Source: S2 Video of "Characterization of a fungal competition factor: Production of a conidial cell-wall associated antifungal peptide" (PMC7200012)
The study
The authors study BbAFP1, a small peptide encoded by the insect-parasitic fungus Beauveria bassiana. They make it in yeast, purify it, and test what it does to other filamentous fungi, including the plant pathogen Alternaria brassicae.

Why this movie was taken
It is part of the tests of how the peptide acts on a target cell. A. brassicae conidia were pre-cultured for 5 h at 26°C in potato dextrose broth, then given BbAFP1 and H2DCFDA, a probe whose green fluorescence reports reactive oxygen species (ROS). The caption says the peptide was FITC-labelled; FITC is also green, so the two signals may not be separable. Single panel: green fluorescence over a grey transmitted-light image, confocal microscope (excitation 488 nm, emission 535 nm). Images were taken every 15 s, apparently starting after 5 min of treatment; the wording is ambiguous and no clock is printed. About 21 distinct images. Scale bar 10 µm. A companion movie shows cells without the peptide.

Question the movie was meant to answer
Does the ROS probe signal in A. brassicae cells change in the presence of BbAFP1, and if so when and where?

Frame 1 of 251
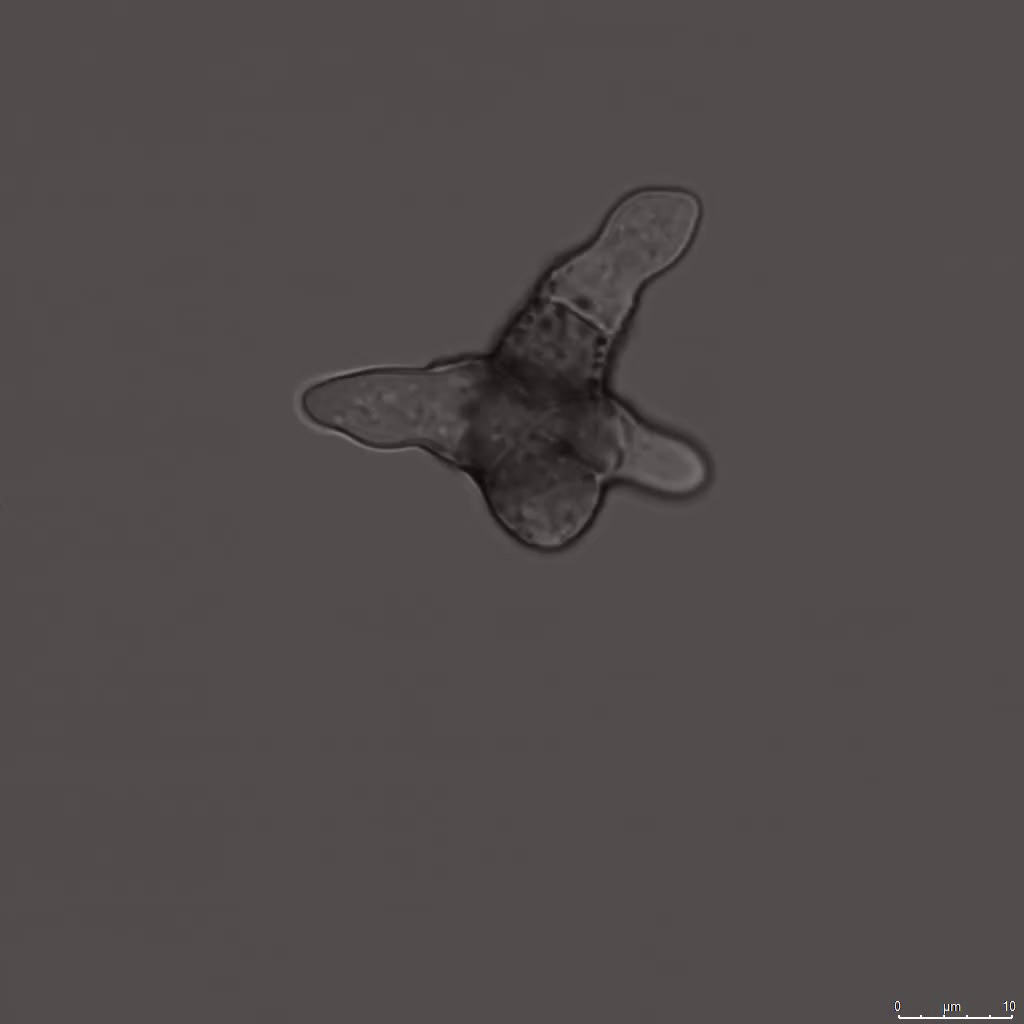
An *Alternaria* spore has germinated and is turning into a young hypha. The dark central body is the conidium, a few cells whose walls are probably melanised. Three paler outgrowths extend from it, most likely germ tubes: two roughly 13-15 µm long and one short stub. A clear cross-wall separates the upper tube from the darker cell at its base, so the compartments could respond independently. In growing fungi, vesicles deliver membrane and wall material to the tube tip, where the wall is youngest and pliable; mitochondria supply the energy and also release some ROS, which antioxidant enzymes normally keep low.

The experiment asks whether BbAFP1 upsets that balance. H2DCFDA enters cells, esterases trap it, and oxidation makes it fluoresce, so signal needs uptake and esterase activity as well as oxidants. FITC on the peptide would fluoresce in the same channel, so a rim signal could be bound peptide and an internal one could be either.

At this point no compartment fluoresces detectably, although peptide exposure may already have lasted about 5 min. Neither oxidised probe nor bound peptide has reached a visible level. The cells look structurally intact, with smooth outlines and granular cytoplasm filling the tubes, but one still image cannot show whether they are growing.

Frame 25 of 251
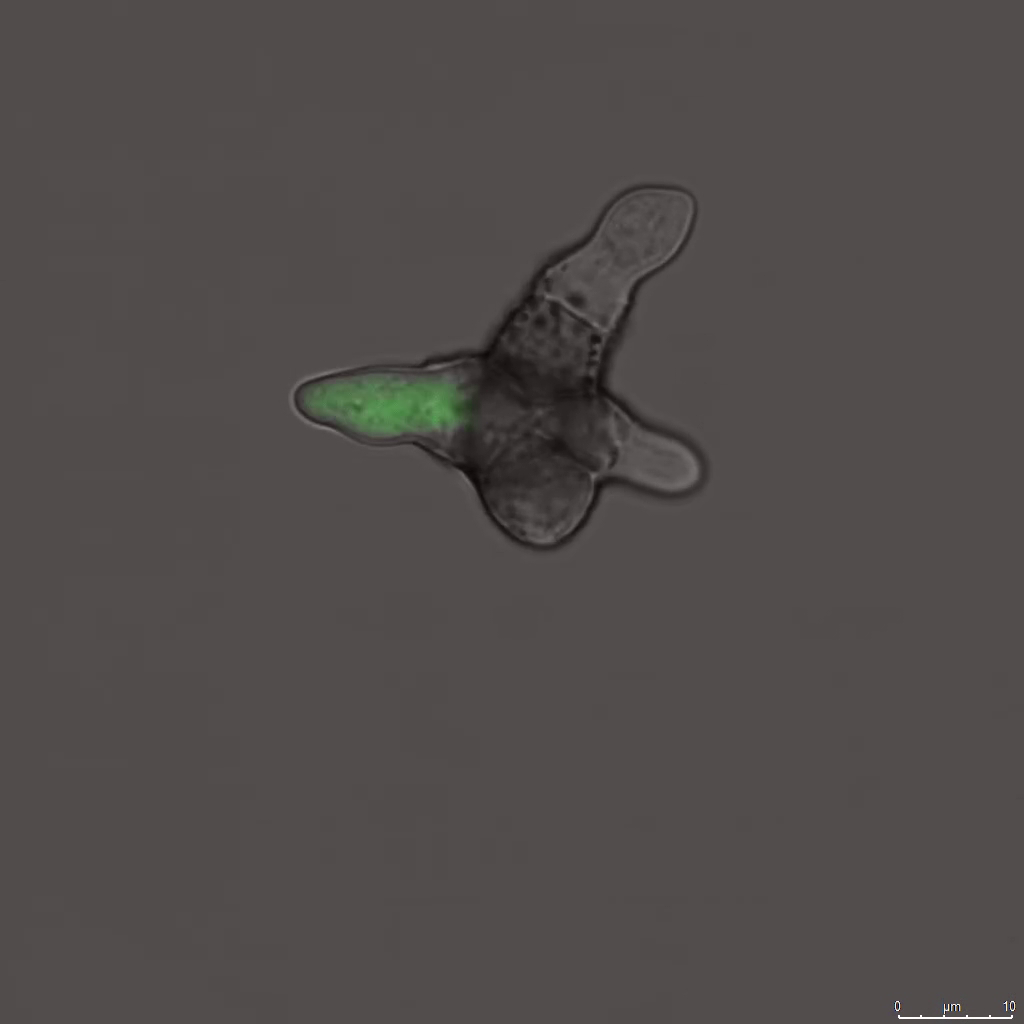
One germ tube has switched state within about 30 s, assuming the stated 15 s spacing: its cytoplasm lights up while the other two outgrowths stay dark. Fluorescence appears faintly in the middle and base of the tube, then brightens and reaches almost to the tip. It fills the interior around small dark inclusions, probably vacuoles or lipid droplets, without first outlining the rim.

That pattern fits trapped probe being oxidised inside the cell, perhaps by ROS leaking from mitochondria faster than antioxidants can remove them. Labelled peptide suddenly entering through a damaged membrane remains possible. A dissolved dye should cross 10 µm in seconds, so the later signal near the tip may reflect local production, or a thin region crossing the detection threshold late.

The neighbours' darkness suggests that compartments respond separately, probably isolated by septa, although pigment could hide signal in the conidium. The responding tube keeps its outline, so this change precedes any visible collapse.

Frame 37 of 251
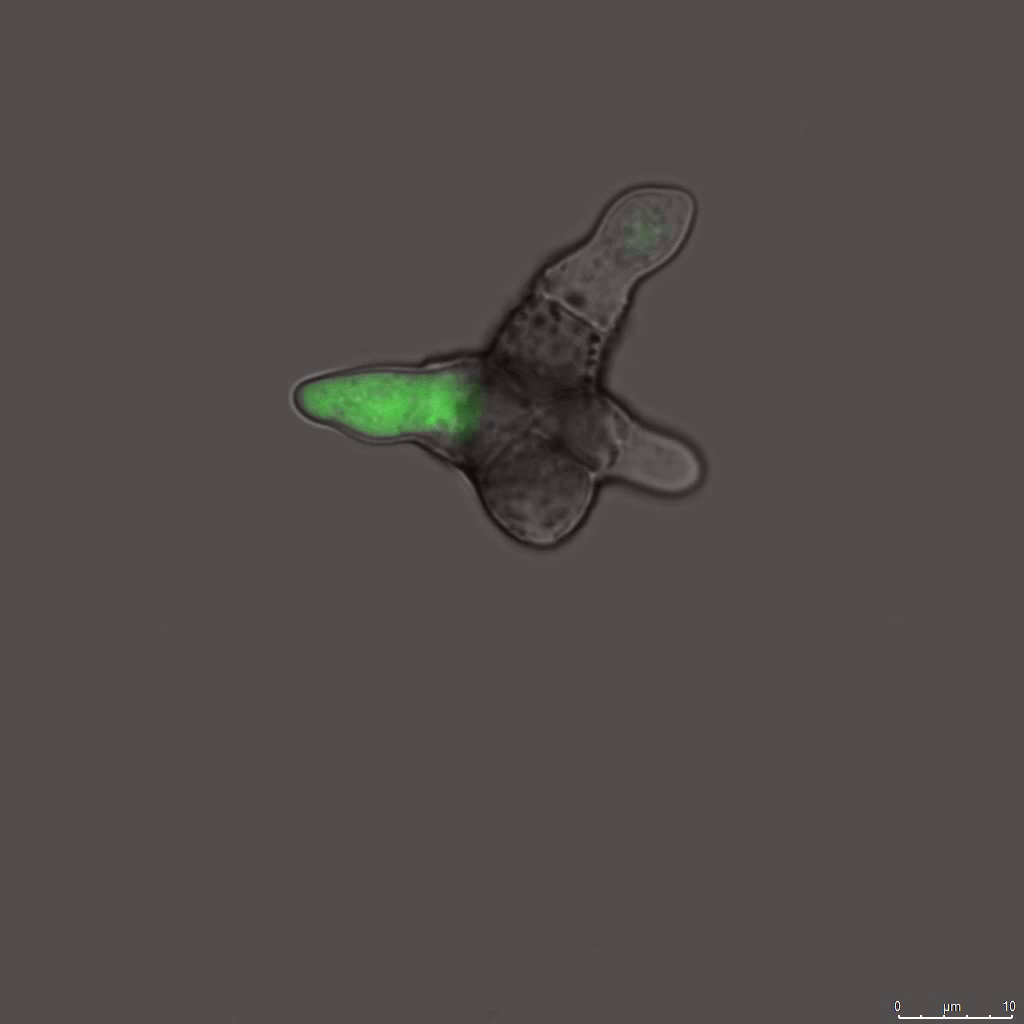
A second germ tube, the one beyond the clear cross-wall, is starting the same change roughly 15 s after the first tube's strong rise. Its signal begins as a faint, patchy glow inside the swollen outer half, while its rim and the cytoplasm next to the septum stay dark. The darker cell between the two tubes shows no signal, so this looks like a separate onset rather than dye spreading from the first tube, though pigment could hide a weak link. A central, uneven start would suit oxidation near mitochondria, but the thickest cytoplasm would also cross the detection threshold first.

The first tube keeps brightening along its length, most strongly toward its base, so oxidised probe is probably accumulating faster than it leaks out. The medium remains dark and neither tube gains a bright rim, which makes labelled peptide a less likely source without excluding it. The short stub is still dark, and all outlines hold, so there is no visible collapse yet.

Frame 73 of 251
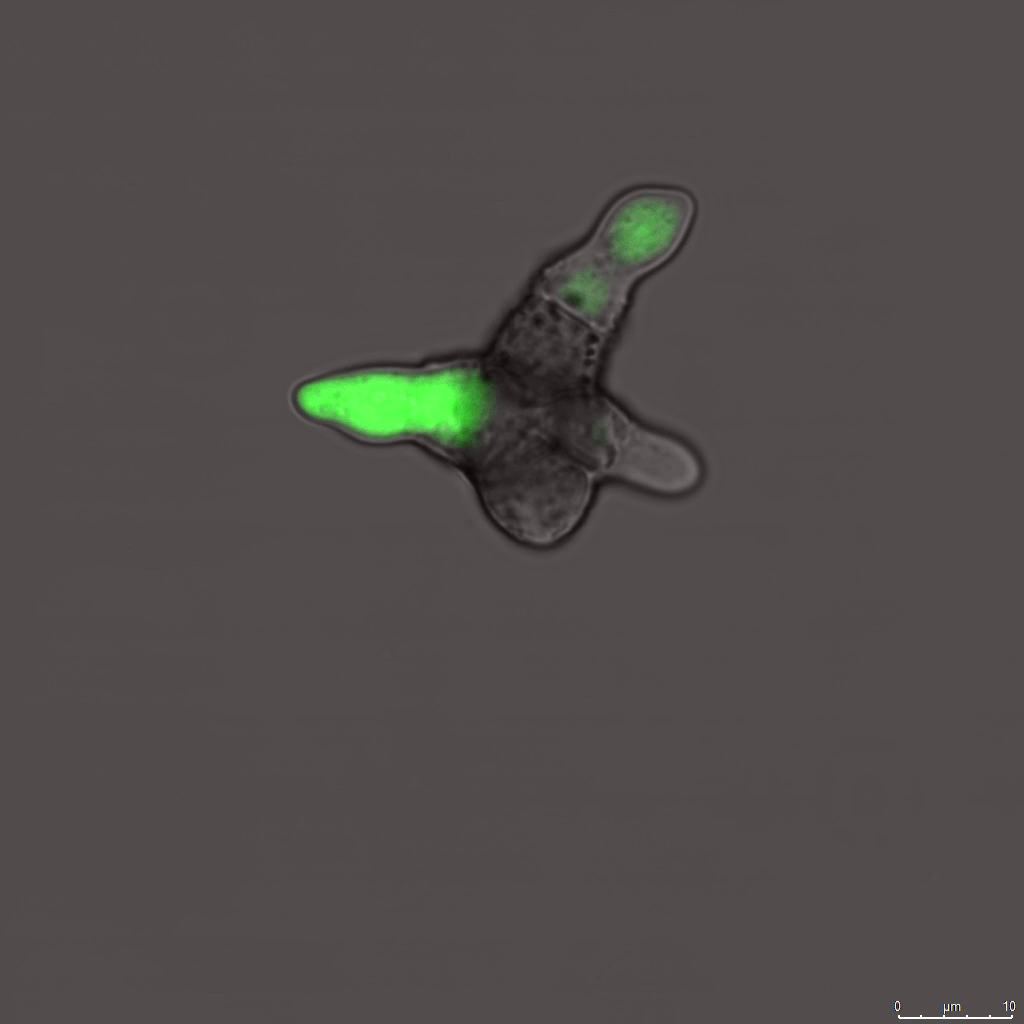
Oxidised probe is still building up in both responding tubes, and they differ mainly in when they started and how strongly they respond. Over about 45 s, the first tube brightens until its display nearly saturates, hiding any further rise or internal pattern. Its signal still ends at the same place near the conidium, which suggests a septum holds the dye back. In related fungi, Woronin bodies can plug septal pores after damage, but no plug is visible here, and pigment could dim the signal.

The second tube rises more slowly. About 15 s after its outer half lit up, a separate patch appeared beside the septum, around a dark inclusion that excludes the signal, and the narrower stretch between stays dim. Freely mixing dye should bridge that gap, so the probe may be held in organelles, or the thin stretch may simply contain too little cytoplasm to register.

A very faint spot at the stub's base might be a third onset, but needs confirmation. All outlines hold.

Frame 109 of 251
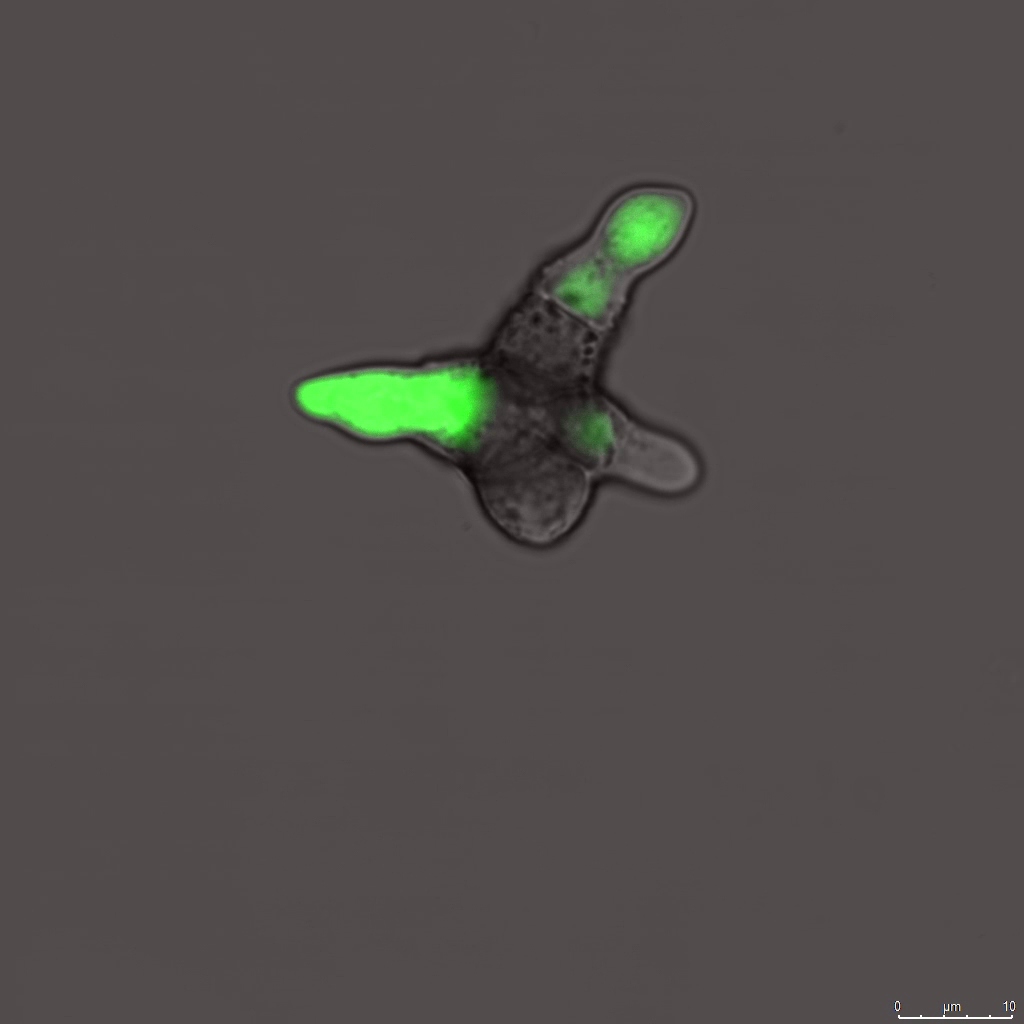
A third compartment is now responding, which confirms the faint spot noted earlier: over about 45 s, the darker conidial cell at the stub's base brightens steadily, while the stub beyond its boundary stays dark. A septum there probably separates the two. This cell lights up with dark, silent cytoplasm between it and the first tube, so a third local onset fits better than spreading dye. It also shows that signal can be seen within the dark body, making pigment alone a weaker explanation for the silent neighbours; they may hold less probe, meet less peptide or have stronger antioxidant defences. The stub, smooth and nearly free of granules, may contain few mitochondria or little esterase.

In the second tube, both patches brighten and almost meet at the neck, so the gap was probably partly a detection limit. The first tube stays saturated and ends at the same base. No outline collapses and no rim lights up, but internal oxidation and peptide entry remain inseparable.

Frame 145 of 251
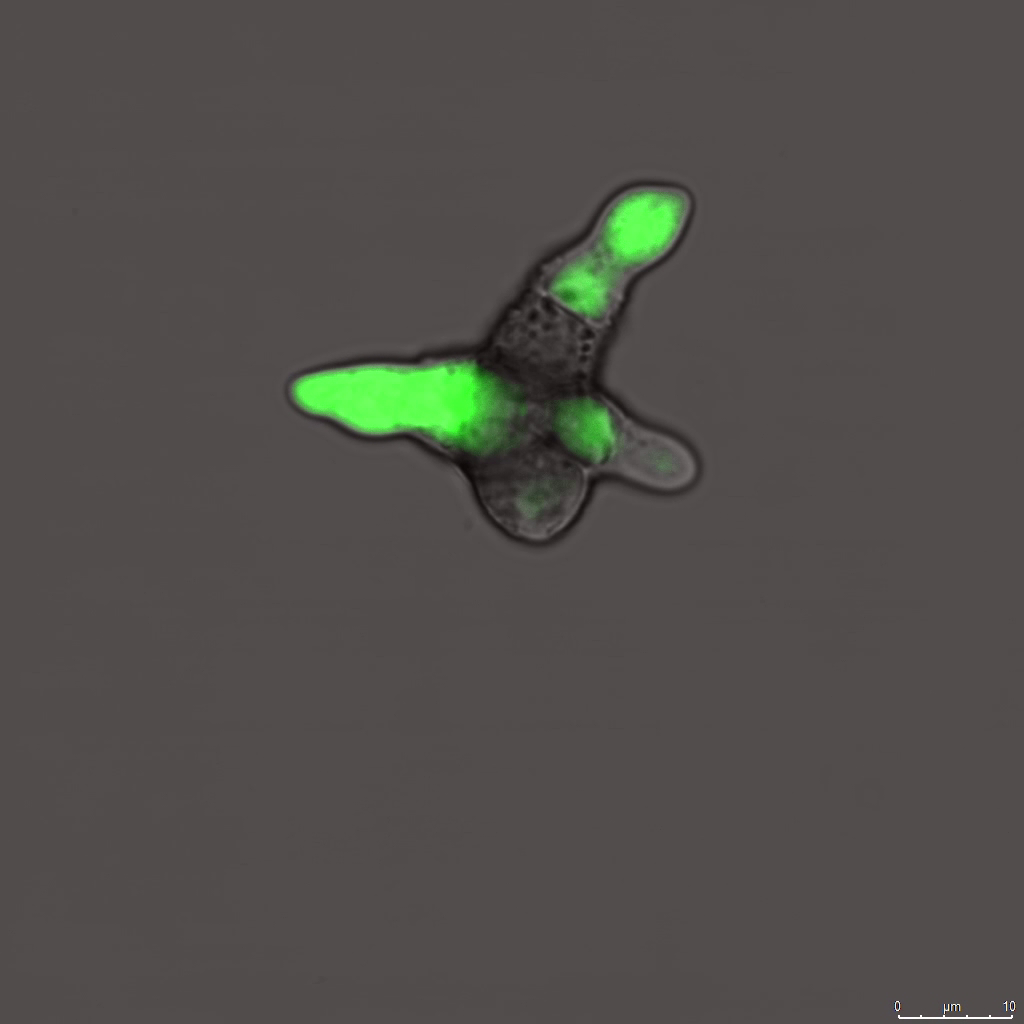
The response now reaches most of the spore, with new compartments joining late while the earlier ones keep brightening. Over about 45 s, the rounded conidial cell opposite the second tube develops a faint, patchy internal glow, and the stub begins to light up in its outer half. The stub's signal starts away from its lit neighbour, so local onset fits better than leakage across the septum. The stub was therefore slow rather than unresponsive, which weakens my suggestion that it lacked mitochondria or esterase.

The first tube's boundary also changes abruptly in the last 15 s: signal extends into the conidium and fades with distance. Oxidised probe may be passing through a septal pore, or the adjoining cell may be starting its own response. Glare alone should have appeared earlier, when the tube was already saturated.

The granular cell beneath the second tube remains dark between responding neighbours, so the response is still compartmental. No outline collapses, and peptide entry remains a possible source.

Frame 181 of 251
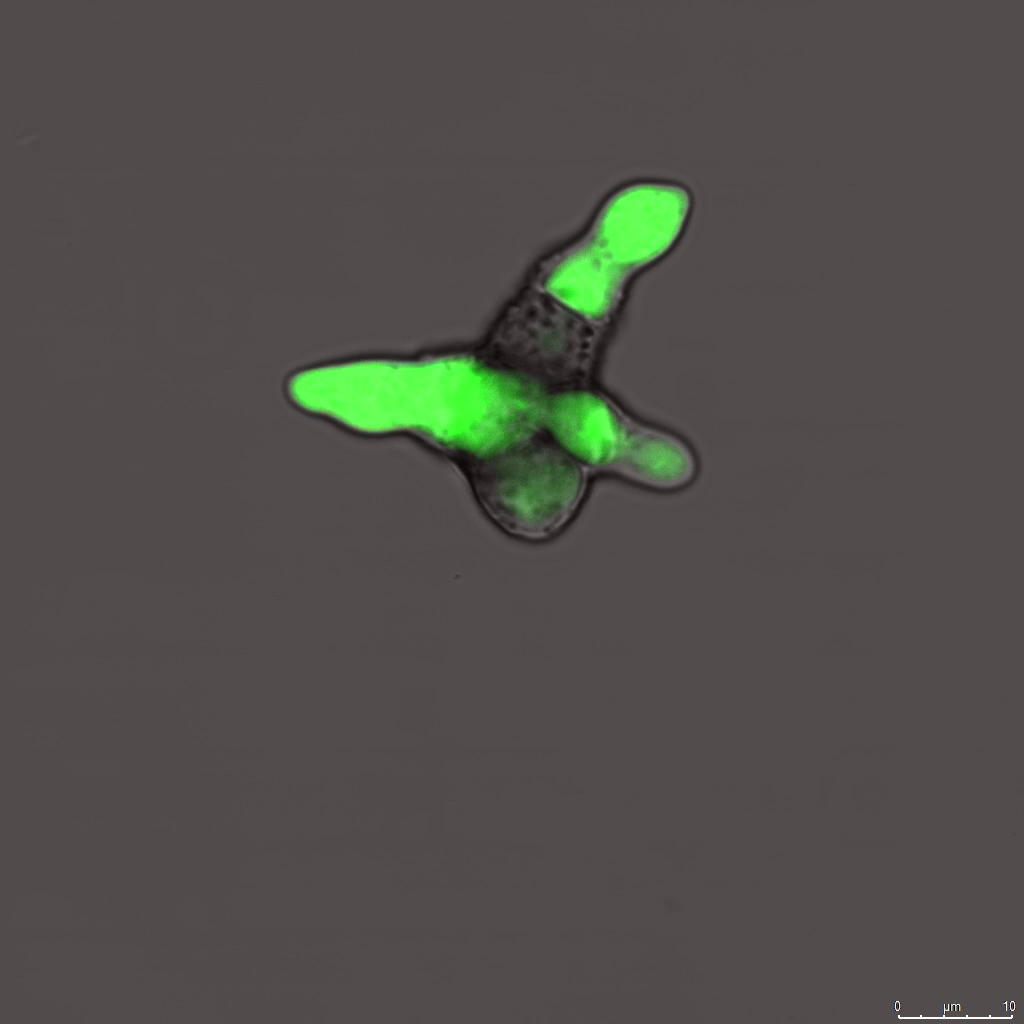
The last silent compartment is now starting to respond, so nearly every visible cell of the spore carries signal. In the granular cell beneath the second tube, a faint glow appears near the centre and strengthens slightly over the last 15 s. It begins away from the brilliant septum, which still forms a sharp edge, so local oxidation fits better than leakage from the tube.

The conidial cell beside the first tube behaves differently: its signal spreads quickly in the first 15 s toward the cell at the stub's base, then mainly intensifies. The lasting gradient from the tube suggests leakage through a septal pore, but uneven thickness or pigment around a locally responding cell could look similar.

The stub now brightens from two places. Its outer glow, which began on its own, keeps rising, while a second, wispy signal reaches in from the lit cell at its base and fades with distance, leaving a dimmer stretch between. Here the boundary shows no sharp step, so some oxidised probe may be crossing that septum, although a second local onset, as in the second tube, is possible. The second tube's outer half and base are now saturated, and they join around dark inclusions at the neck.

The pigmented cells mostly respond late, perhaps because their walls slow peptide or probe entry, but the thin-walled stub also lagged, so wall type alone cannot set the order. All outlines still hold.

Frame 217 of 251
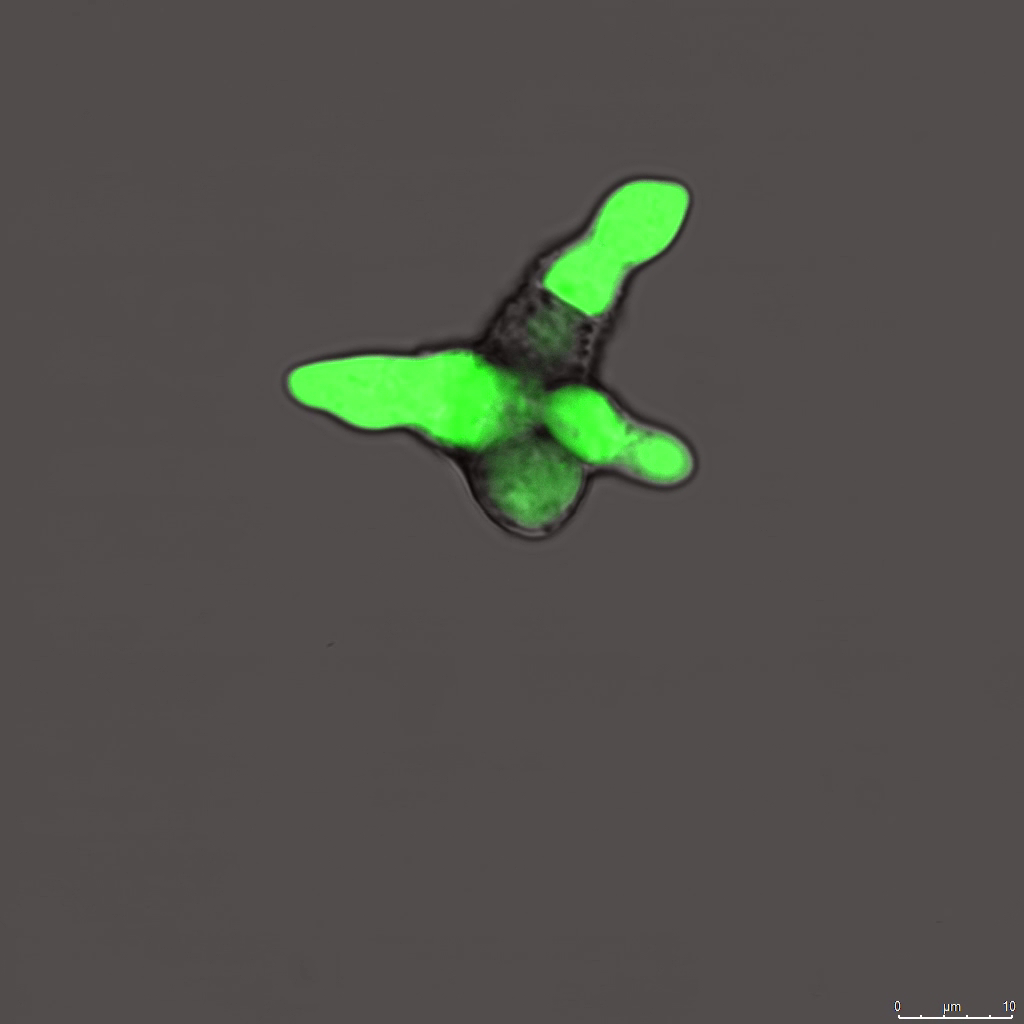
The spore has moved from recruiting new compartments to building up signal in those already responding, at very different rates. The stub and the rounded conidial cell became visible at about the same time, yet over these 45 s the stub's outer half climbs close to saturation while the rounded cell about doubles and stays far dimmer. The stub may oxidise probe faster, or pigment may dim the rounded cell, though the cell at the stub's base also becomes brilliant within the dark body. The dim stretch between that cell and the stub's outer half fills from both ends and nearly closes.

The second tube is now saturated right up to its septum, and glare probably hides the inclusions at its neck. The granular cell across that septum gains only a weak central glow, so the cross-wall still holds dye back. Beside the first tube, the gradient persists and its dimmer far part hardly rises. I earlier took this gradient to favour pore leakage, but free dye should even out over a few micrometres in seconds, so uneven thickness, pigment, an unseen wall or bound probe fits better.

Outlines still hold. Repeated laser exposure can also oxidise this probe, but the companion spore without peptide, also imaged every 15 s, reaches less than a fifth of the displayed brightness seen here, and one of its cells fades again. Exposure alone is therefore an unlikely source, provided the settings match.

